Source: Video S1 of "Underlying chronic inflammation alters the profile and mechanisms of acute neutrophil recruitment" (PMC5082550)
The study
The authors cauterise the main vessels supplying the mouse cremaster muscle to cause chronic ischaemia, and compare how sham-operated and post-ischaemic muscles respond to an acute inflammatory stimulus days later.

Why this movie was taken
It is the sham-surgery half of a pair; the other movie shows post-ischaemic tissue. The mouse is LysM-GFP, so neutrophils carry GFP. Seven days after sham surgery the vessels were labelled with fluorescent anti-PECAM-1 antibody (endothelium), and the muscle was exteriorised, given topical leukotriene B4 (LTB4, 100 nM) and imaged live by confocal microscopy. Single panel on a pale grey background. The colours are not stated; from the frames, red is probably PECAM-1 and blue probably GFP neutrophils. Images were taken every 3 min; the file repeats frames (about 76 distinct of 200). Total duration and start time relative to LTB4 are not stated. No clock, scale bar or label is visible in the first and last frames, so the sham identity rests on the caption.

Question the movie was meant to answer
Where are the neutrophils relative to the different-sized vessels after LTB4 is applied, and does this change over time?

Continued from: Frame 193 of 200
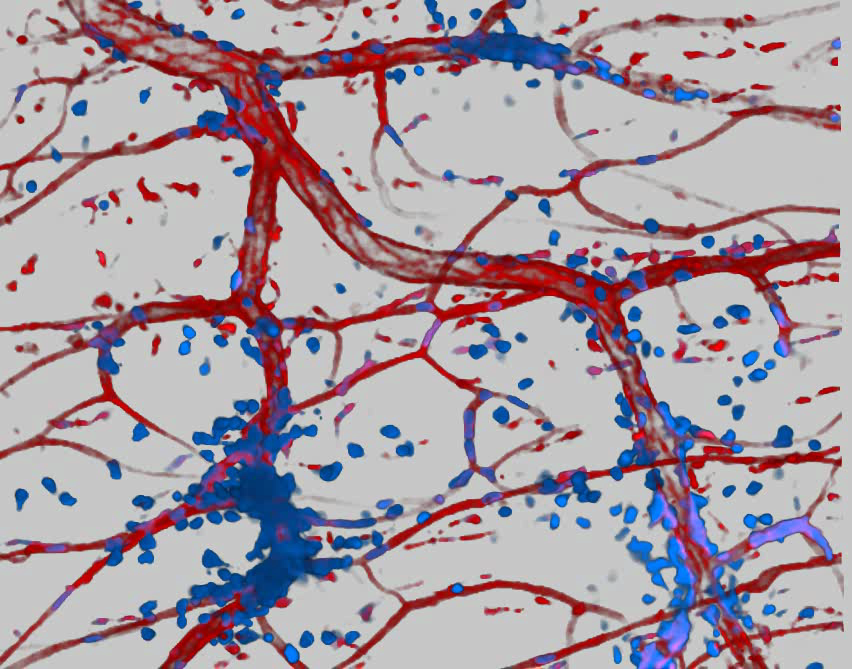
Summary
In this sham-operated cremaster, neutrophils respond to LTB4 by accumulating in certain wide, probably venular segments and then dispersing into the muscle. LTB4 is known to act through BLT1 and β2 integrins; the movie shows the resulting cell positions, not the signalling. The file holds 45 distinct time points, so at 3 min each it spans about 2.2 h, if none was skipped.

Neutrophils first line the trunks, with one dense mass (frame 1). By frame 67 (about 42 min) they pack two trunk segments, cluster in a third, and a first few lie outside the descending trunk. By frames 97–109 (63–75 min) the masses turn knobbly, free cells appear beside them and a lower stretch fills. By frame 155 (about 111 min) older sites show bared endothelium, a perivascular cuff and scattered interstitial cells, while the lower stretch begins to disperse. By frame 193 (about 132 min) PECAM-1-lined wall runs between neutrophil fringes in the descending trunk, where GFP-covered area has roughly halved from its peak, yet the lower-left mass is at its largest.

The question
Neutrophils concentrate in and around wide, probably venular vessels, but only in certain segments, about three neutrophil diameters wide. Most capillary-sized branches, one to two cells wide, hold few, often elongated cells, although some small side branches fill. The distribution changes: mainly within vessel outlines at frame 67, bulging and cuffing at 109, then perivascular and interstitial at 155 and 193. Sites change out of step, and the lower-left and upper masses persist.

The movie answers partly. The preference and outward shift are clear, but vessel type is unmarked, there is no scale bar, projection blurs inside from outside and wall crossing is unresolved. The imaged depth drifts up to frame 67 and resets at 71, then shifts again from 166, which affects small-vessel counts and part of the late loss. It cannot by itself show an ischaemia effect.

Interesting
1. Recruitment is segmental: the diagonal trunk, about four neutrophil diameters wide, stays sparse beside the packed descending trunk (frames 67–193), and so does the trunk above the lower-left mass, though it is about as wide as packed segments. Local flow, adhesion molecules or vessel identity may decide. The pattern is well supported, its cause unknown. Test with ICAM-1 and smooth-muscle actin labelling, and blood velocity measurement.

2. Exit lags accumulation, and neutrophils linger beside the wall: the lower segment is smooth at 109, knobbly at 155 and fringed at 193, a lag of roughly half an hour. Pericytes or basement membrane may delay release; in TNF-stimulated cremaster, neutrophils crawl on pericytes for about 20 min before leaving the wall (PMC9672103). I am fairly confident of the sequence, less of retention. Test by labelling both layers and tracking single cells in three dimensions.

3. Neutrophils can fill a branch within one 3 min step, as below the lower junction just after frame 97, and seem to occupy the whole width. Other masses grew gradually. The abrupt case could mean aggregation or stalled flow, perhaps involving platelets, rather than individual adhesion alone. Confidence is low, given the sampling and projection. Test with faster imaging, plasma tracer and platelet labelling, then platelet depletion.

